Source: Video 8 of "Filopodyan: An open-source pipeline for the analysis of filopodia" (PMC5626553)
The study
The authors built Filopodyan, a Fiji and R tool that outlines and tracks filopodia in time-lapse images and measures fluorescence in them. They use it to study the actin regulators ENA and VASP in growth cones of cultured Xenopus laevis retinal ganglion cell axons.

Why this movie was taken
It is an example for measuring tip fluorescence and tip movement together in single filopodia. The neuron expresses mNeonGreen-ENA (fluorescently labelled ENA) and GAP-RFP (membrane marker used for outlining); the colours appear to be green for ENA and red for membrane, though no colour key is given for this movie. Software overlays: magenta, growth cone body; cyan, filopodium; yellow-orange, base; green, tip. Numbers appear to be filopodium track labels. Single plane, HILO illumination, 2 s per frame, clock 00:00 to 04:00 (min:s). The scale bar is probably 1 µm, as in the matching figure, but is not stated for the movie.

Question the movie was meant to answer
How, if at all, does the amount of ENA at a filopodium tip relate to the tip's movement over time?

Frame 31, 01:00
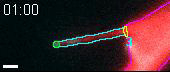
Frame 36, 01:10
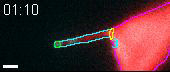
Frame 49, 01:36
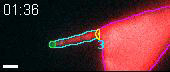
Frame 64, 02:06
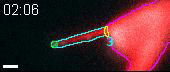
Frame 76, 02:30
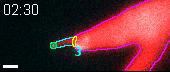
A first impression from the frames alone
ENA seems to alternate between the filopodium tip and the growth cone edge. Seen: tip ENA wavers from 00:40 and drops at 00:48, and ENA-like signal gathers behind the base from about 00:50 and lines the edge by 00:58. The reverse occurs at 02:34: the bright rim at the front disappears and tip ENA climbs steeply over 02:34-02:38, with the tip then less than about one scale bar from the front. Inference: filopodial tip and veil edge may compete for a limited local ENA pool, so veil advance and filopodium extension would tend to alternate. This could also loosen the tip-ENA/tip-speed link. Two exchanges in one cell could be coincidence, and focus changes could dim either site.

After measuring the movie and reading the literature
Filopodium tip regains ENA as cell edge arrives
In one filopodium the actin regulator ENA fades from the tip and returns once, as the ENA-rich cell edge comes within about a micrometre, but two changes in one filopodium do not show that tip and edge trade a shared supply.

A filopodium is pushed out from its tip, and ENA, which helps actin filaments grow, gathers both there and along the advancing veil of the growth cone. The first reader saw ENA leave the tip as the edge lit up, and later the reverse, and proposed competition for a local pool.

First, the limits. This is one filopodium with one loss and one regain. Photoconversion, the direct test, cannot be done here, and the correlation test did not support competition.

The two transitions are real. Tip signal falls from about 196 to 79 display units in the first minute, and edge excess jumps at 00:52-00:54. At 02:32-02:40 the front rim vanishes and the tip doubles, from 86 to 170. Fig. 5C, without overlays, shows the same tip changes.

Alternation does not follow. Tip ENA was falling about 25 s before the edge brightened, and a dim patch appears in the shaft behind the tip and lasts about a minute. Tip and edge are both dim at 01:44-02:02 and around 03:20. From 02:38 to 02:50 both are bright, though the edge signal is then a spot behind the base rather than the rim. The level correlation is -0.49, but phase-randomised series match it in 10% of trials, and it is -0.14 after detrending. Alternation appears in 0 of 3 other judgeable movies. Only Video 6 (VASP) was measured: r = 0.09 and -0.28 for two tips, one near saturation. Videos 5 and 10 were judged by eye.

The second event is the more informative. The ENA-lined veil comes within about 1 µm of a static, ENA-poor tip; signal appears in the short shaft, then the tip, and the filopodium grows again. That fits supply by the edge, but transfer is inferred. Against it, the tip had begun to edge up from 74 to 98 a few frames earlier, and edge excess fell only from 73 to about 50 as the tip rose.

This kind of event is known. The source paper shows edge ENA passing to new tips (Fig. 4 B-C) and plots this filopodium's tip ENA against movement (Fig. 5 C-E). The same group later reported that 17 of 32 re-extensions in these neurons followed a lamellipodium catching up with a static tip, with missing ENA or TOCA-1 provided by the joining structure (PMC11006392). No report of tip-edge alternation was found.

Verdict: transitions confirmed, alternation not, competition unsupported; the second event fits a published type.

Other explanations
1. Competition for a limited local ENA pool (first reader). For: negative level correlation, r = -0.49; two opposite-going transitions. Against: p = 0.10, weaker on detrending, tip loss starts first, both-low and both-high periods, no alternation in 0 of 3 judgeable movies. About 0.07 as main cause.
2. Tip ENA goes with tip movement and edge ENA with edge movement, independently. For: both relations here (p = 0.058 and 0.012, uncorrected); the first is plotted in Fig. 5 D-E. Against: does not by itself explain the timing at 02:32-02:40. About 0.7; compatible with the best explanation.
3. Focus or tilt. For: single plane; the paper says filopodia often move in and out of focus. Against: the tip dims while the shaft patch beside it brightens and membrane stays visible. About 0.1.
4. Overlay or compression artefact. Against: Fig. 5C without overlays shows the tip loss, the shaft patch, a bright rim spot beside the tip at about 152 s and a bright tip at 160 s. Below 0.05.

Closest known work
Nearest, opened: PMC11006392, same group, Xenopus RGC growth cones, ENA and TOCA-1. SAME: 17 of 32 re-extension events followed an advancing lamellipodium catching up with a static tip; tip fluorescence peaks shortly before re-extension; one or both proteins are often absent from the static tip and provided by the joining structure (Fig. 5B, E, F). DIFFERENT: about TOCA-1/ENA overlap, with 'especially TOCA-1' the absent protein; no tip-edge anticorrelation in the passages read.
Opened: PMC5626553 (source), edge-to-tip handover for new filopodia, Fig. 4.
Not opened, abstract only: PMC3992947 (Enabled and Diaphanous antagonism, not one pool at two sites); PMC4165403 (losing Ena-WAVE complex binding impairs lamellipodia and moves Ena to tips of filopodia-like extensions in fly macrophages).
LEFT AS NEW: nothing established. Alternation of ENA between tip and edge was not found in 5 searches, but this movie does not establish it either.

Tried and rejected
Raw green-channel reading (ring and label contaminate it). Lagged cross-correlation: deepest level value -0.57 with the edge 6-12 s after the tip, detrended -0.18; lagged values not tested for significance. Derivatives: -0.19, not significant. Video 9 unusable for edge ENA (saturated). Video 10 white-pixel count (56-133) uninformative and not used. Video 6 tip near saturation, so shallow dips could be missed. No quantitative tip-edge test in Video 5, the only other unsaturated ENA movie. Searches found no report of tip-edge alternation.

